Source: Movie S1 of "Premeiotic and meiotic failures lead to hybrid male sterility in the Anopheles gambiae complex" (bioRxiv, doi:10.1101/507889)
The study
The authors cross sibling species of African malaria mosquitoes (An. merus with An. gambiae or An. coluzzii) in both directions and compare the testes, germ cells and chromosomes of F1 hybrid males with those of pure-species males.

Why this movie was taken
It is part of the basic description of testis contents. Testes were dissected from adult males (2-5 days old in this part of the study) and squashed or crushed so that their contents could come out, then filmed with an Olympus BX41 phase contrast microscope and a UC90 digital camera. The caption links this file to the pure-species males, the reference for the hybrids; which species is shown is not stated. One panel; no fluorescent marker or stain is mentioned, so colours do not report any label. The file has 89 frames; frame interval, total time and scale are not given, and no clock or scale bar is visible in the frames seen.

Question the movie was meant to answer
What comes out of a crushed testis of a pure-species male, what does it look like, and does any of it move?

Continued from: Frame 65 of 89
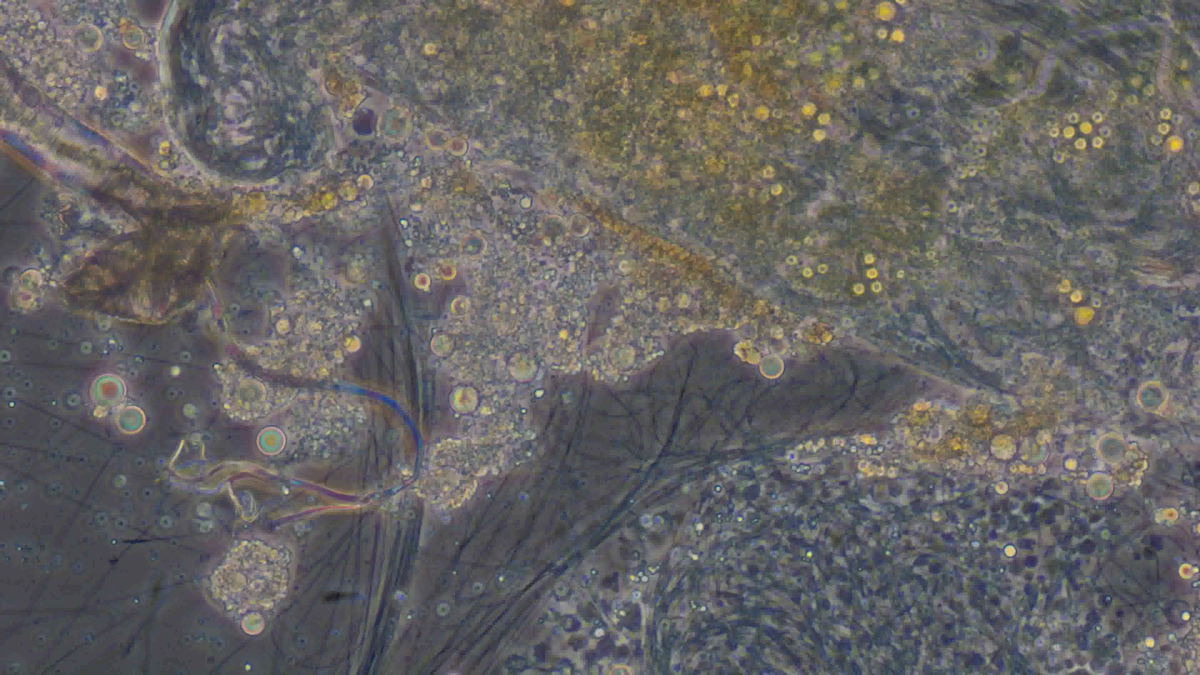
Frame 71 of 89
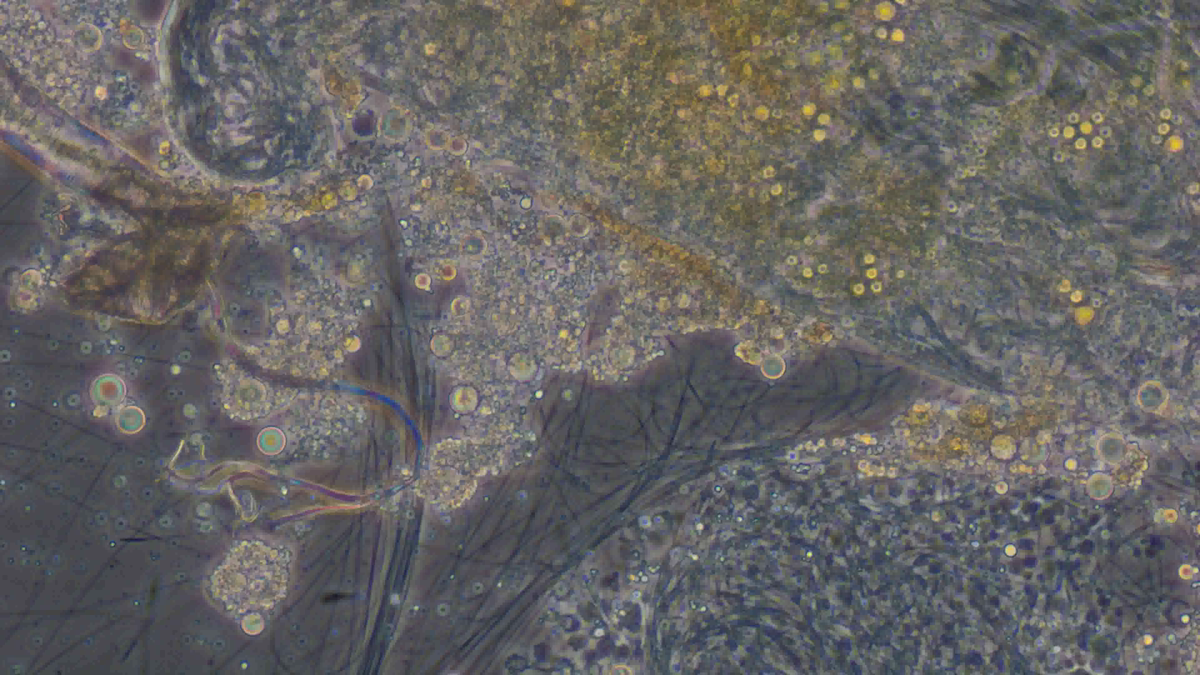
Packed sperm deep in the large body shift again: flagella that lay flat swing back into a set of steeper, nearly parallel strands, while the globule clusters beside them hold their pattern. Long, flexible filaments that push on close neighbours tend to align by contact alone, so this need not mean that their dyneins are synchronised. Strands moving in or out of focus could add to the change.

In the fluid pocket, the single thick arc near the narrow end opens out into two or three thin arcs side by side, so the flagella that had gathered there separate again and had not stuck together. The droplet on the margin, which earlier rocked to either side by about an eighth of its width, is back near where it began. That back-and-forth suggests pushing by flagella more than a steady current. At the narrow end of the large body, the bundle hardly moves and the gap beside it shrinks. Loose flagella therefore still bend, though they change shape more slowly than at the start, and no sperm clearly swims away.

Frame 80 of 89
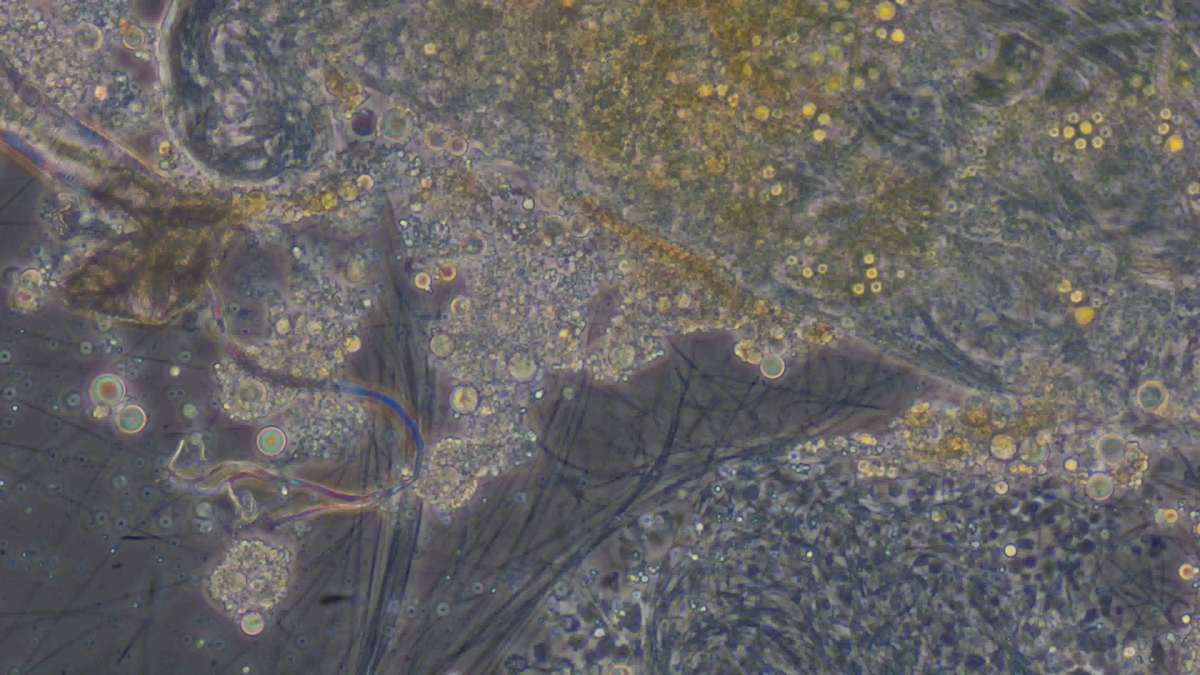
Packed sperm deep in the large body lose the side-by-side order they had just gained, so crowding aligns them only briefly and ongoing bending probably breaks that order up. Far from the sheath-like edge, the parallel strands give way to filaments curling around a rounded area, while nearby globule clusters hold their pattern. If crowding alone set their shape, the aligned state should tend to persist. Focus shifts could still exaggerate the change.

In the fluid pocket, a long, dark strand comes to span the space from the fat-body-like clump into the narrow end within a few frames. It could be one or more flagella pushing forward, the nearest thing yet to advance, or strands already there that swing into focus; no head can be followed along it. Toward the wider end, one flagellum draws a broad, rounded loop. A free sperm could swim out of such a loop, so this one may be held at one end or by its neighbours. The narrow-end bundle keeps its small gap with only slight reshaping. Bending persists, and no sperm clearly swims away.

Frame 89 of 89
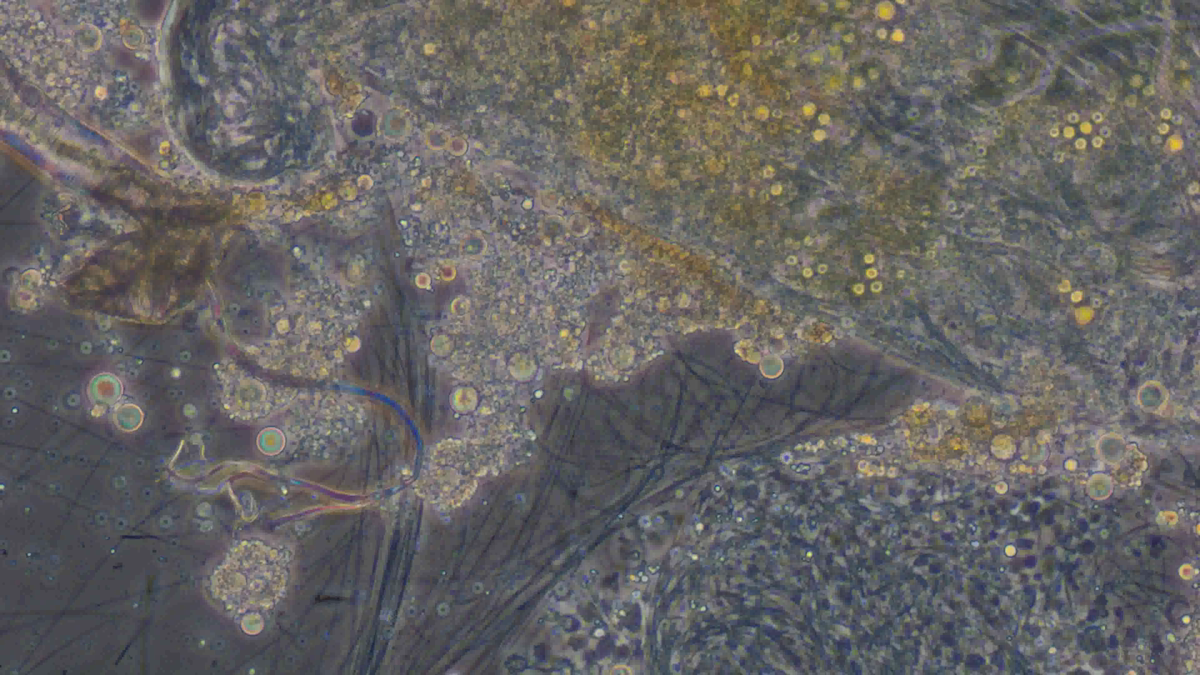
The sperm are still bending when the movie ends. In the fluid pocket, the broad loop opens into shallower strands that cross at mixed angles, so that flagellum was not permanently coiled, and the long strand spanning the pocket stays but changes its line. At the narrow end of the large body, the bundle is nearly still and its gap has almost closed. Deeper in, curled filaments partly give way to slanting strands, while the globule clusters keep their pattern, so tissue flow remains a poor explanation.

Taken together, this pure-species testis holds abundant elongated sperm alongside round cells, probably earlier germ cells or spermatids. Repeated, reversible bending, clearest in the loose flagella, argues for working axonemes with ATP still available, although the loose flagella changed shape faster at the start. Motility is patchy: filaments in the rounded lobe and among most of the round cells never stir, and the narrow-end bundle mainly settled one way. The movie gives hybrids a reference for both sperm formation and motility. It does not show fertilising ability or effective swimming: no sperm clearly swims away, probably because they are crowded or tethered, and beat rate cannot be measured without a time scale.

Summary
The testis makes sperm in cysts, where sister germ cells pass through meiosis and elongate together; in Anopheles, ripe cysts break down and release sperm into a reservoir inside the testis (PMC1570359). This one holds long filaments, almost certainly flagella, packed behind a sheath-like edge and loose in the surrounding fluid. A neighbouring mass mixes filaments with dark round bodies, probably earlier germ cells or spermatids. This outpouring is already present at frame 1, and no new release follows.

Times are frame numbers, because no interval is given. From frame 1 to 9, loose flagella and parts of the packed mass visibly change shape, and they keep bending to frame 89, though loose flagella change faster at the start. Dynein-driven sliding of axonemal microtubules, powered by ATP, is the probable cause. Loose flagella bow together from about 30 to 43, cross irregularly by 50, bow again by 59, gather into one thick arc by 65 and separate by 71. The bundle at the narrow end of the large body behaves differently: it leans one way from about 25, slows, and nearly stops by 69, as if settling. Filaments in the rounded lobe and among most of the round cells never move. Globules and the sheath-like edge stay in place, so the tissue does not flow; small particles creep slowly in the fluid. Crowding or tethering probably turns beating into reshuffling, since no sperm clearly swims away.

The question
The movie answers it partly. Elongated sperm have come out as hair-thin flagella, single and in thick bundles, with granular, droplet-rich material that is probably fat body (frame 1). The round bodies are visible, but phase contrast alone cannot stage them. Movement is clear: loose flagella differ in curve and crossing at frames 1, 21, 43, 65 and 89, and some packed flagella rearrange too. Repeated reversal in the loose flagella makes active beating the best reading, although local eddies or pushing neighbours could move some strands. Progressive swimming, beat rate and fertilising ability are not shown. The act of release is not captured, and the movie alone offers no hybrid comparison.

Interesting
1. Sperm appear to bend while still packed behind the sheath-like edge (frames 9–89). In Aedes, sperm in the male's seminal vesicles are mostly inactive and become rapidly motile at insemination (PMC6898104). Anopheles sperm may be competent earlier, or the crush and medium may have activated them. Confidence is moderate. Film intact testes and vary the medium, with and without accessory gland extract.

2. Loose flagella bow alike at about 30–43, cross by 50 and bow alike again by 59. Beats may couple briefly through fluid or shared anchorage. Confidence is low, because a local current could do the same. Track flagella and tracer beads at high frame rate and change the viscosity.

3. Motility is patchy. Filaments in the rounded lobe and most of the round-cell mass are still, while packed filaments elsewhere and loose flagella move; thick bundles keep their course, but strands inside them shift. Still cells may be spermatids not yet separated, tightly held sperm or dead cells. Confidence is high in the contrast but low in its cause. Label membranes, nuclei and actin to test separation, apply a viability dye, then tease the still regions apart and see whether their flagella beat.

